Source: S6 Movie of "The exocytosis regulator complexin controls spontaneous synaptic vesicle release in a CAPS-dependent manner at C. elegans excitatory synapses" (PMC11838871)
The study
The authors test what two conserved regulators of synaptic vesicle release, complexin (CPX-1) and CAPS (UNC-31), do at excitatory and inhibitory neuromuscular junctions of C. elegans, using mutants, electrophysiology and locomotion assays.

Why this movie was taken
It is one of six free-moving videos, one per genotype (wild type, single mutants and double mutants). These worms carry both cpx-1(Δ12), a knock-in deleting the last 12 residues of CPX-1, and unc-31(e928), a null mutation. Single panel, greyscale, no fluorescent marker; several dark worms on a pale background. The methods describe 20-s recordings at 10 Hz of L4-stage worms on NGM plates with a thin layer of OP50 bacteria, but one worm per plate, so it is unsure whether all those details apply here. The printed clock runs from 0.0 to 19.8 sec; the video plays at 4× speed. No scale bar.

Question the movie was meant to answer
What body posture and how much spontaneous movement do worms with both mutations show?

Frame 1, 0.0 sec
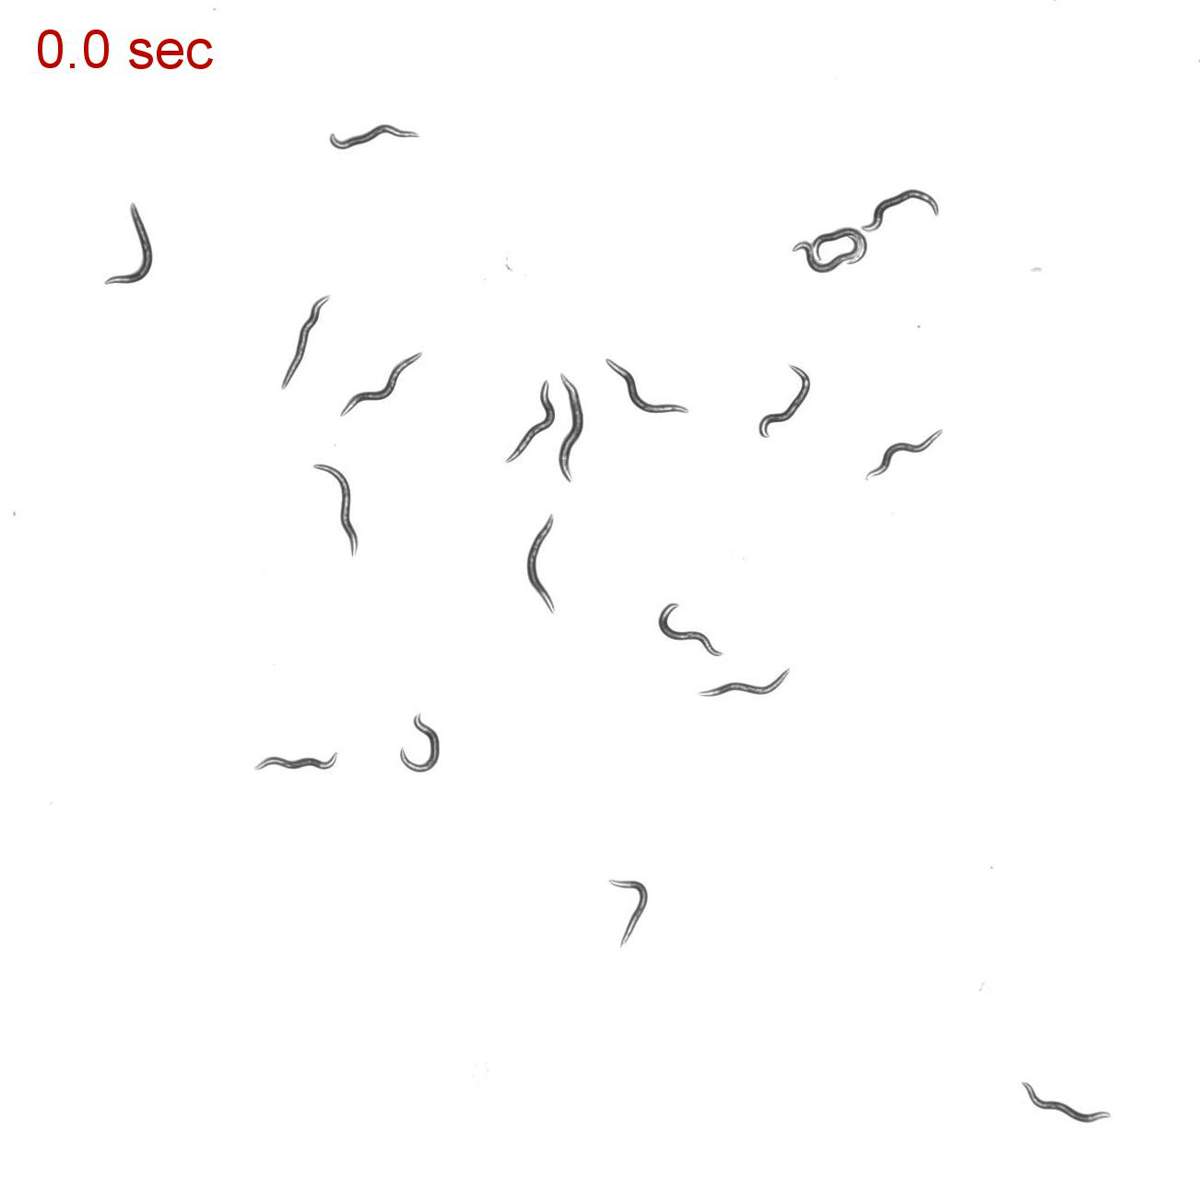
Each worm's posture is a readout of its neuromuscular junctions. Cholinergic motor neurons contract body-wall muscle on one side while GABA neurons relax the opposite side, and in a normal crawling worm this alternation travels along the body as a dorsoventral wave. Transmitter release depends on SNARE-driven vesicle fusion. From other work, complexin both restrains spontaneous fusion and supports evoked fusion, and its C-terminal end binds membrane and helps the restraint. CAPS promotes dense-core vesicle exocytosis, and so neuropeptide signalling; its role at synaptic vesicles is less settled. unc-31 nulls are typically sluggish. These worms lack both CAPS and the last 12 residues of CPX-1, so the movie asks what posture and movement remain.

At the start, the roughly twenty worms can still bend in both directions: many hold shallow S-shapes with two or more alternating bends, so muscle tone is not uniformly lost or locked. Posture varies, though. Some bodies form a single open arc or a sharp mid-body bend, others have one end hooked, and one tight ring is probably two worms in contact. Such shapes could be held passively or be moments of a slow bend or turn. One frame cannot separate these, so activity is still unknown.

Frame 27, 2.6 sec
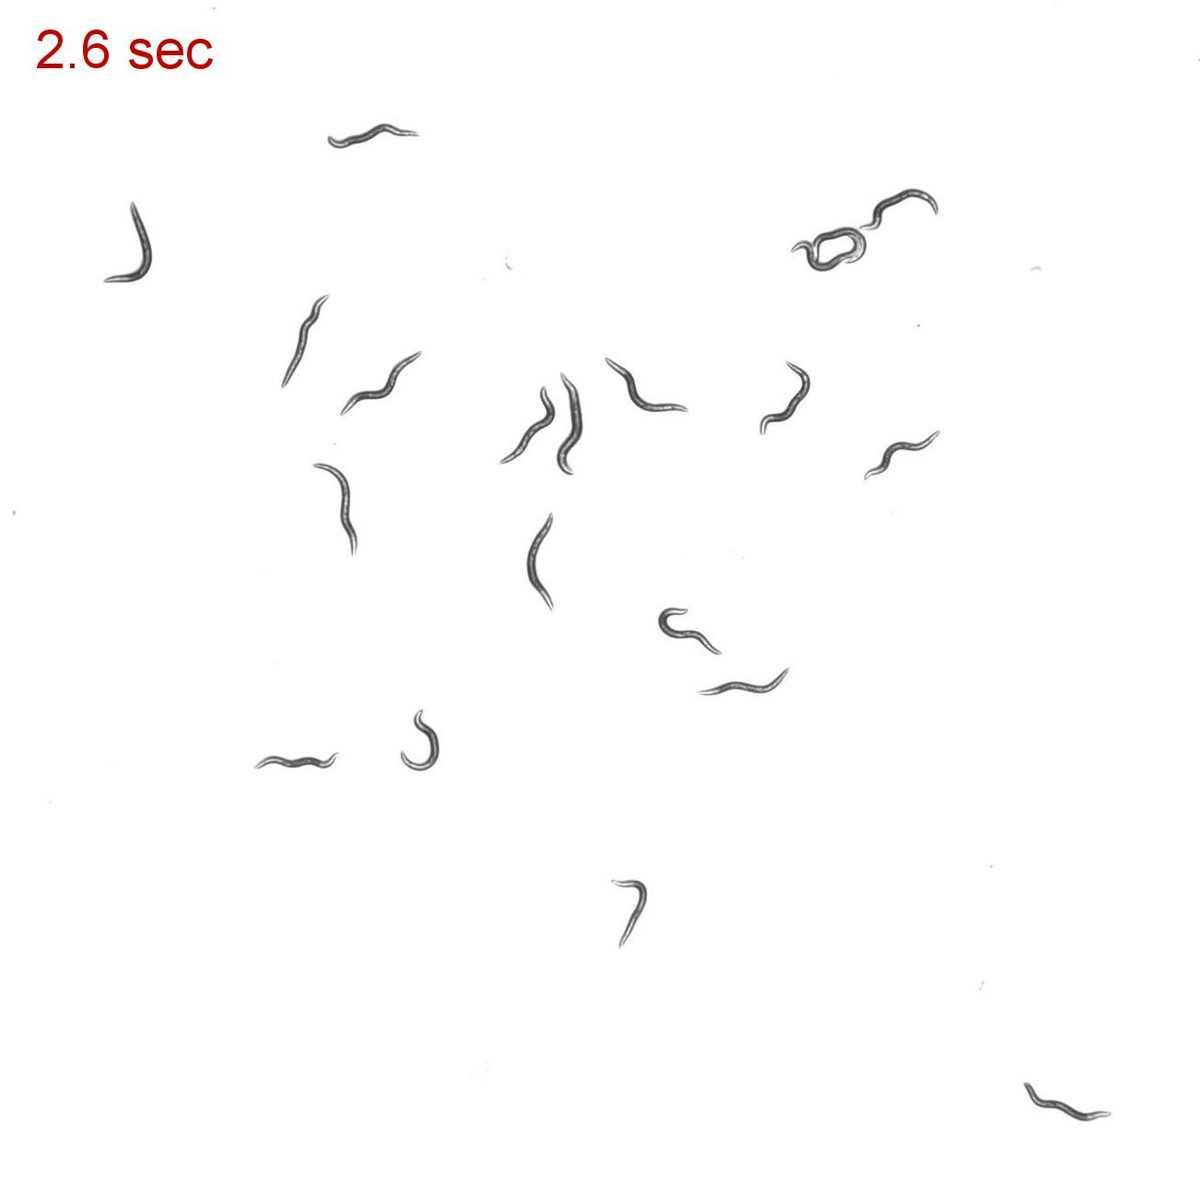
These worms can still activate their muscles locally but rarely turn this into crawling. Over 2.6 s most keep both posture and position, so the shallow S-shapes and open arcs seen at the start are largely held rather than caught mid-wave.

The exceptions move mainly at one end. The hooked worm below the central pair swings its curled tip, the longer worm of the pair bends its lower end into a hook, and a worm to their right partly opens its hooked end. The moving ends are probably heads, which have their own motor circuit. The pair's other worm slides along its own shape by under a tenth of a body length, so slow propulsion remains possible.

Neuromuscular transmission therefore still works, at least in the movers. Weak drive to the locomotor circuit, perhaps from the neuropeptide signalling lost without CAPS, would fit this sluggishness. Ordinary pauses on food could contribute, and this movie alone cannot assign the CPX-1 deletion's share.

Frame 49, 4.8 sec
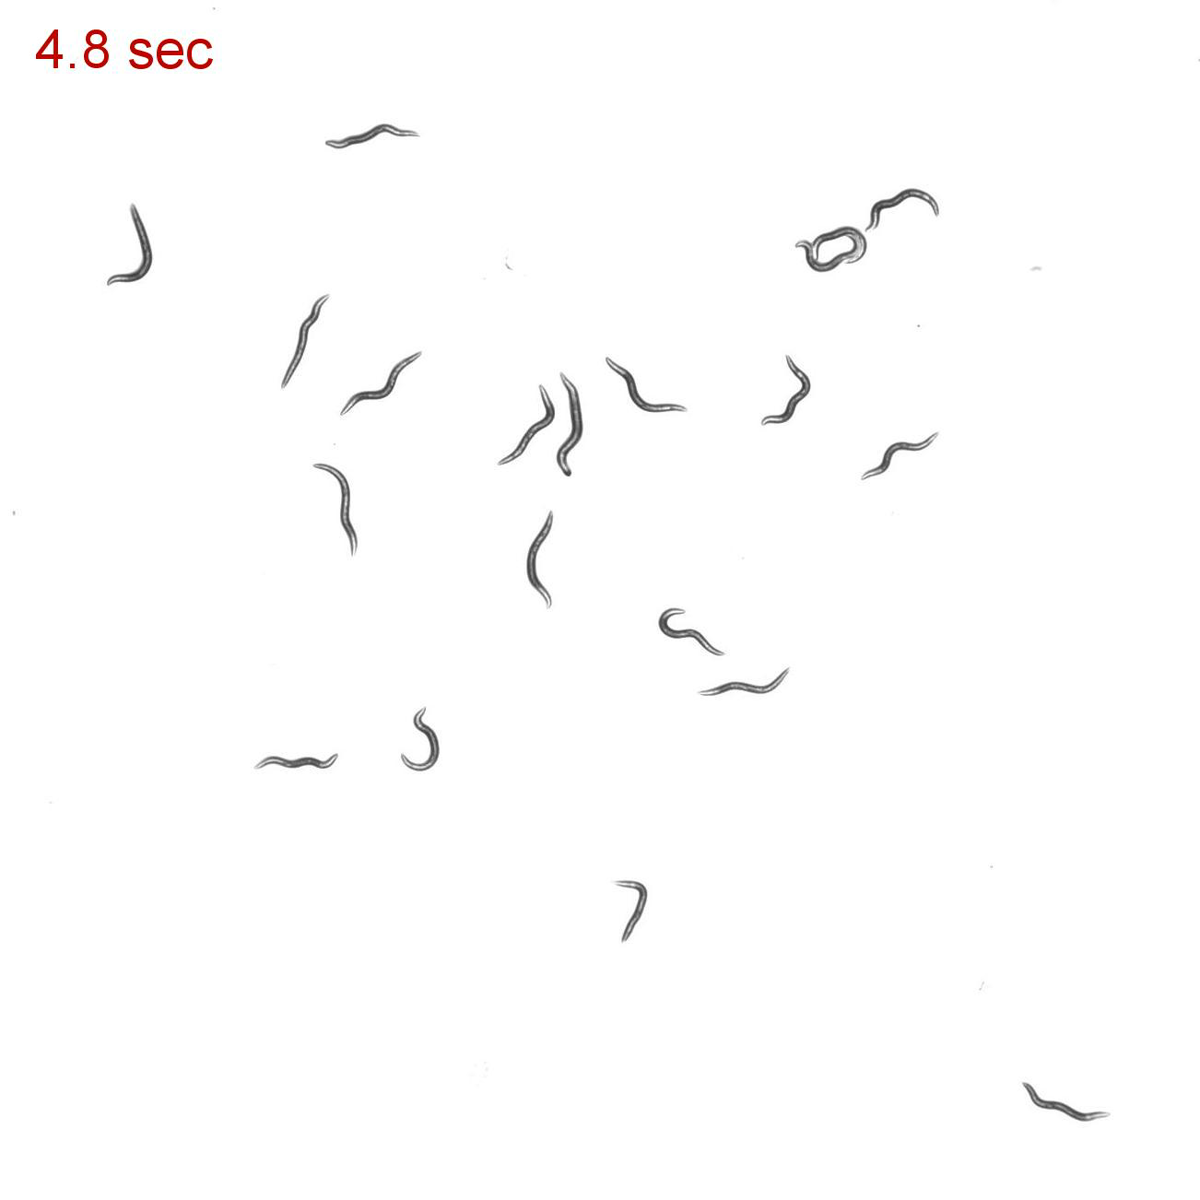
The worms go on making small end movements while most mid-body bends stay put, so local bending seldom becomes propulsion. The shorter worm of the central pair curls its upper tip further, then swings it straight within about a second. Its longer neighbour slightly relaxes the hook at its lower end, and the worm to their right opens most of its hook. The uppermost worm flattens its curled end too. These ends can therefore bend and release, which argues against locked contraction there.

The worm whose hook opens also slides along its own shape by about 0.06 of a body length, away from the hook, so a weak body wave is probably reaching its trunk. A typical worm in the wild-type companion movie covers about a quarter of a body length in 2.2 s. If the moving ends are heads, as suspected, head motor neurons are probably active while the ventral-cord circuit is weakly driven. Most bodies barely change, but what holds a bend is open: surface tension on agar could keep a quiet worm in shape, whereas in moulting sleep static bends are actively maintained by muscle (PMC4099128).

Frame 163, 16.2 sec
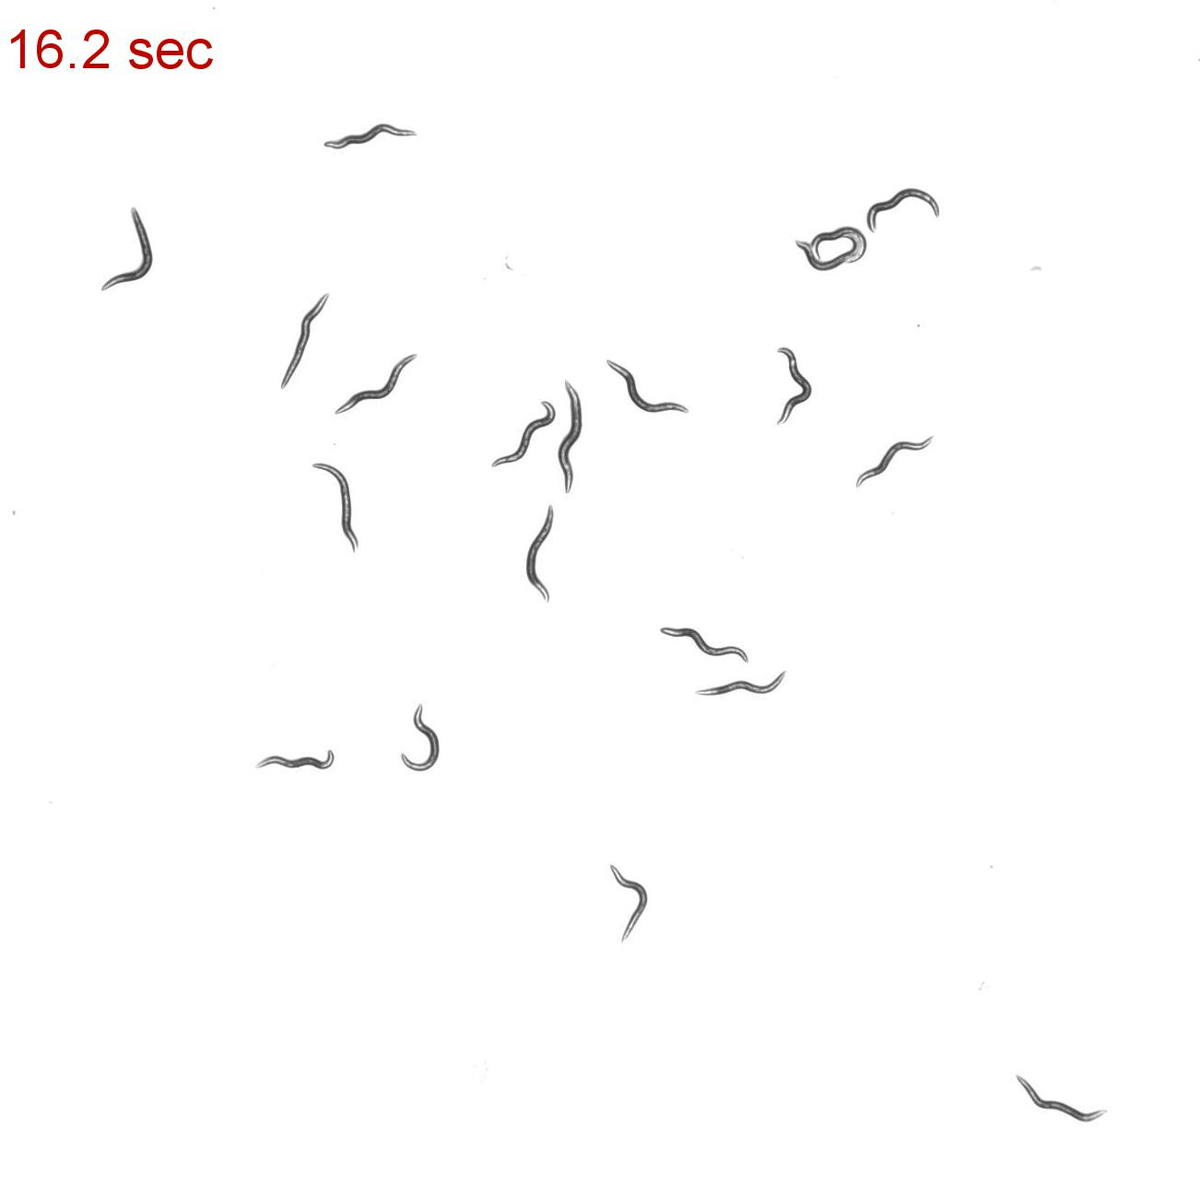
These worms can still turn muscle bending into propulsion, but slowly, in few animals and often tail-first. The hooked worm beside its straighter neighbour, well below and to the right of the central pair, slides out of its hook along its own track by about 0.3 of a body length, mostly before 14 s. Its hooked end is probably the head, a pale pharyngeal region ahead of the darkest gut, so it is backing up, its tail leading into a new bend. The worm whose hook had opened also backs up, by about 0.14, while its head curls to the other side and back. The central pair's shorter worm recurls its head and reverses by about 0.12. The S-shaped worm at the far right instead creeps head-first by about 0.09. In the wild-type companion movie a typical worm covers about one body length in this time.

Bends fixed on the plate pass along a creeping body, toward the head when it reverses, so slow propagation survives and the circuit can drive both directions.

Most others hardly travel. Even the ring keeps its form, though its free tip bends the other way. This fits weak or infrequent circuit drive better than paralysis; loss of CAPS-dependent peptide release probably contributes.

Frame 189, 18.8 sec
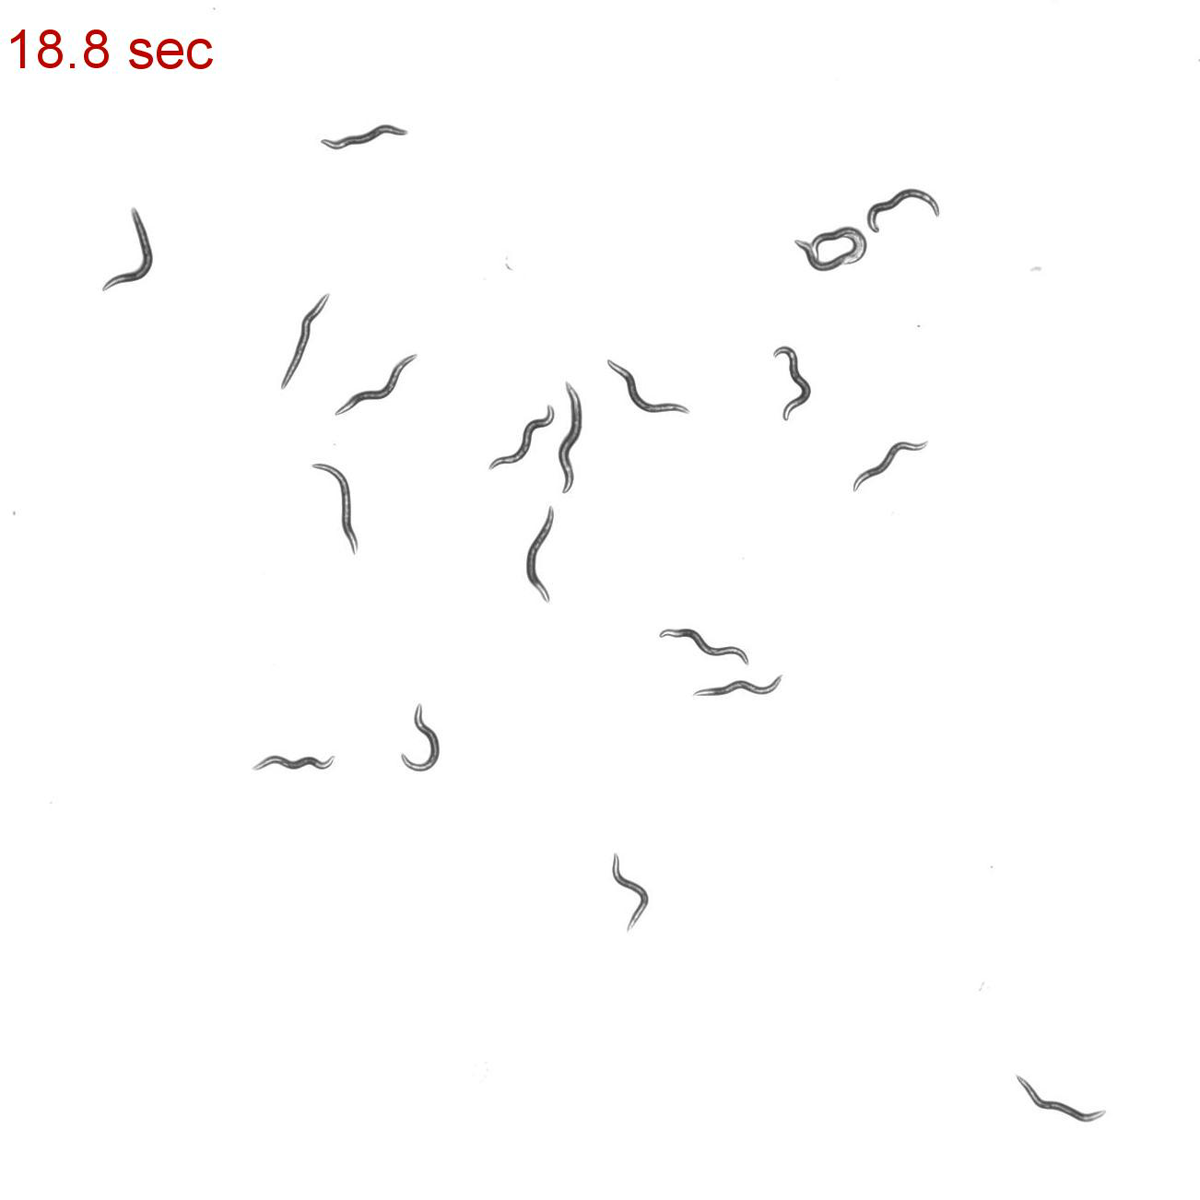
These worms still produce slow, low-amplitude crawling, and the same few animals stay active while the rest sit still. The clearest mover is the lowest of the sharply bent worms. It advances head-first by roughly a tenth of its length in 2.6 s, its upper end turning as it leads while the lower end follows round a bend that stays fixed on the plate. The uppermost worm and the S-shaped one at the far right also slide forward, by less than a tenth of their length. Others go the opposite way: the worm to the right of the central pair and the pair's shorter worm each back up by about a twentieth, the latter opening its curled head as its tail edges outward.

In the neighbouring pair below the centre, the upper worm's pale head swings to one side and then the other with almost no travel. This looks like head foraging, so opposing head muscles can probably still be driven in alternation. The ring, the C-shaped worm and several others hold their posture. Release at the junctions thus remains usable; weak, infrequent drive to the body circuit is the likely limit, though a partial junction defect could also contribute.

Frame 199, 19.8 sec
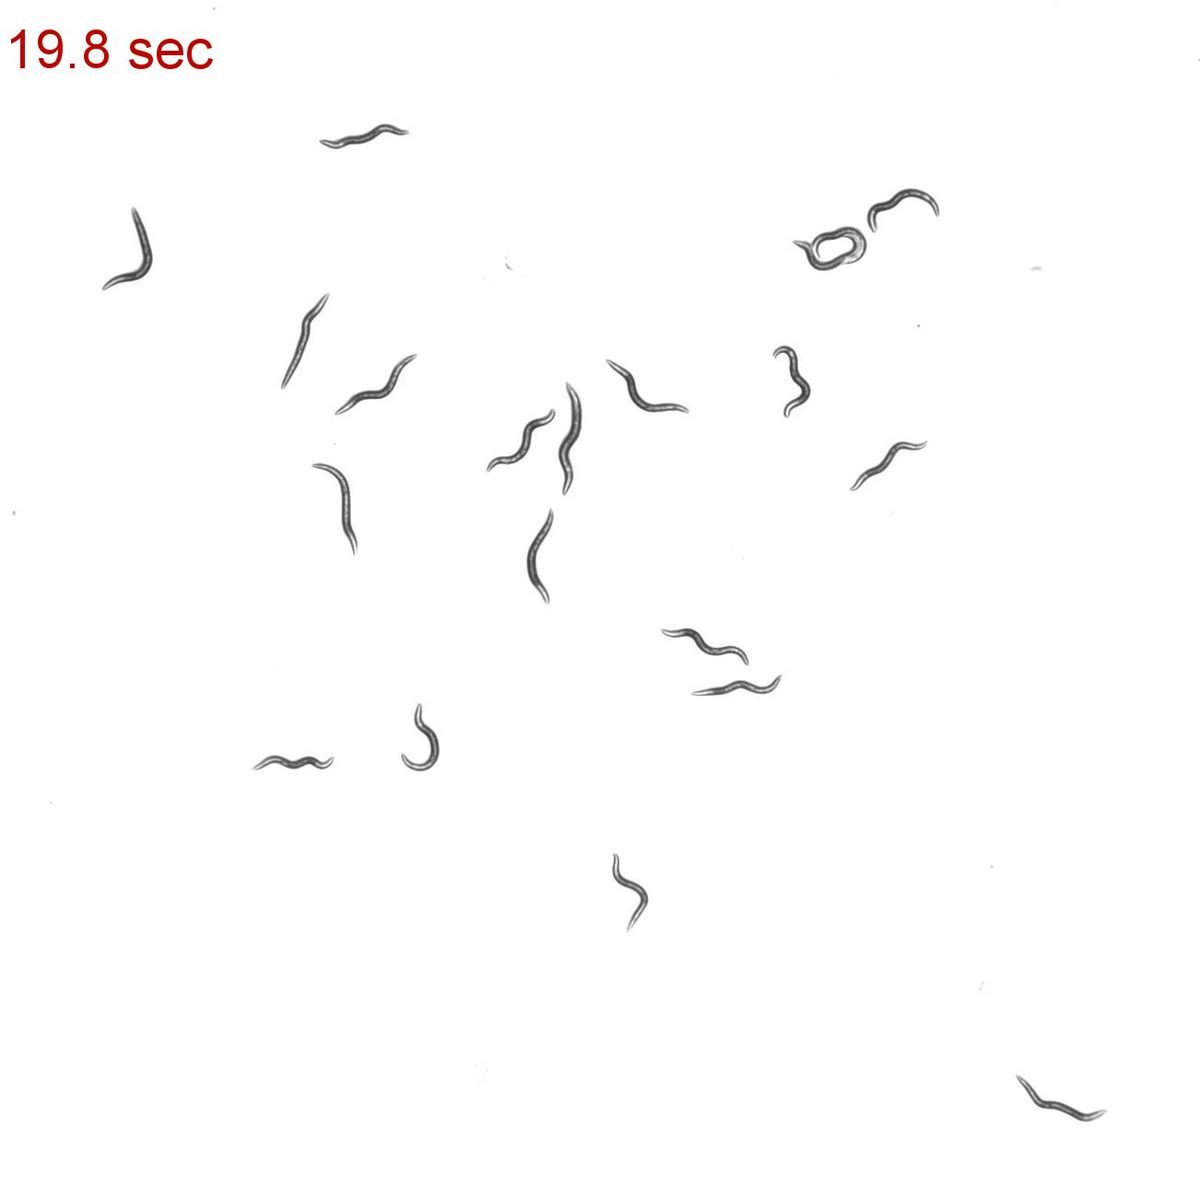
These worms end the recording as they spent most of it: able to bend the head promptly, but rarely driving the whole body. The upper worm of the neighbouring pair below centre swings its bent head straight within about 0.3-0.4 s, then carries it gently over to the opposite side. Head junctions and muscle can therefore change and reverse local tension quickly, so the slow crawling is unlikely to come from sluggish muscle alone. The shorter worm of the central pair opens its upper hook more gradually, mostly in the last half second, while its tail edges outward.

That worm and the one to the right of the pair each back up by only about 0.04 of a body length. The lowest bent worm, which had been crawling, has stopped; the ring and most others stay put.

Over 19.8 s, the double mutants mostly keep shallow bends or open arcs, with sparse, slow movement. Weak body-circuit drive after CAPS loss remains a plausible cause, but separating the CPX-1 deletion's contribution needs the single mutants and synaptic recordings.

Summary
Cholinergic motor neurons contract body-wall muscle while GABA neurons relax the opposite side; passed along the body, this alternation makes the crawling wave. Here that system works, but weakly and in few animals. At 0.0 s, roughly twenty double mutants hold shallow S-shapes, open arcs or sharp single bends. By 2.6 s most have kept shape and place, while a few flex one end. Between 4.8 and 16.2 s the hooked worm below and right of the central pair backs out of its hook by about 0.3 of its length, its bends staying fixed on the plate; the worm to the right of the central pair and the pair's shorter worm also reverse slowly. From 16.2 to 18.8 s the lowest sharply bent worm advances head-first by about a tenth of its length. Between 18.8 and 19.8 s movement is again mainly small head bends. Release and muscle can therefore support bending and propulsion; infrequent drive to the body circuit, plausibly from lost CAPS-dependent signalling, is the likelier limit, though a partial junction defect remains possible.

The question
Worms with both mutations keep mostly shallow bends or open arcs and move little. Comparing 0.0 with 19.8 s, many bodies nearly overlie their starting outlines; the best movers slide about a third of a body length. The 2.6 and 16.2 s frames show that movement survives as head bending and slow crawling, so these worms are sluggish rather than paralysed. In the companion movies, median speed is about 0.09 body lengths per second in both wild type and cpx-1(Δ12), but about 0.004 in unc-31 and 0.006 here. The double mutants' bends are also about a third flatter than wild type, and close to those of unc-31 alone. So the posture and movement resemble unc-31, and the CPX-1 deletion adds no large visible change. With one 20-s movie per genotype, a small effect in either direction, or a change in release at the junctions, would be missed.

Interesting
1. The head often bends while the mid-body stays still, as in the upper worm of the neighbouring pair below centre. Head circuits may be less affected than the ventral-cord circuit. Moderate confidence: the pale pharyngeal region identifies most heads, but circuit activity is not recorded; calcium imaging of head and body motor neurons, or optogenetic drive of cholinergic body neurons, would test it.

2. Three of the five clearest movers travel mainly tail-first, whereas nearly all wild-type and cpx-1(Δ12) worms in the companion movies make net head-first progress. Backward drive may be relatively spared; in other work unc-31 mutants showed a mild increase in backward movement during motion bouts in lethargus (PMC3699835). Low confidence with so few movers; longer tracking with heads marked would test it.

3. Worms of one genotype split into slow movers and nearly still animals, some with a single sharp bend. Outside lethargus, unc-31 mutants spend more time in a quiet waking state (PMC3699835). The still ones could be in that state, or in lethargus itself, when a hockey-stick posture is common (PMC4099128). Low confidence; tighter staging, pharyngeal-pumping counts, hour-long recordings and a touch stimulus would separate these from a constant motor deficit.

4. The ring, probably two worms in contact, persists from 0.0 to 19.8 s although its free tip reverses its bend. A third worm that touches it early swings its near end clear within about 8 s. Contact alone may not trigger withdrawal, or drive may be too weak to separate entwined bodies. Low confidence; gentle-touch assays and higher magnification would help.

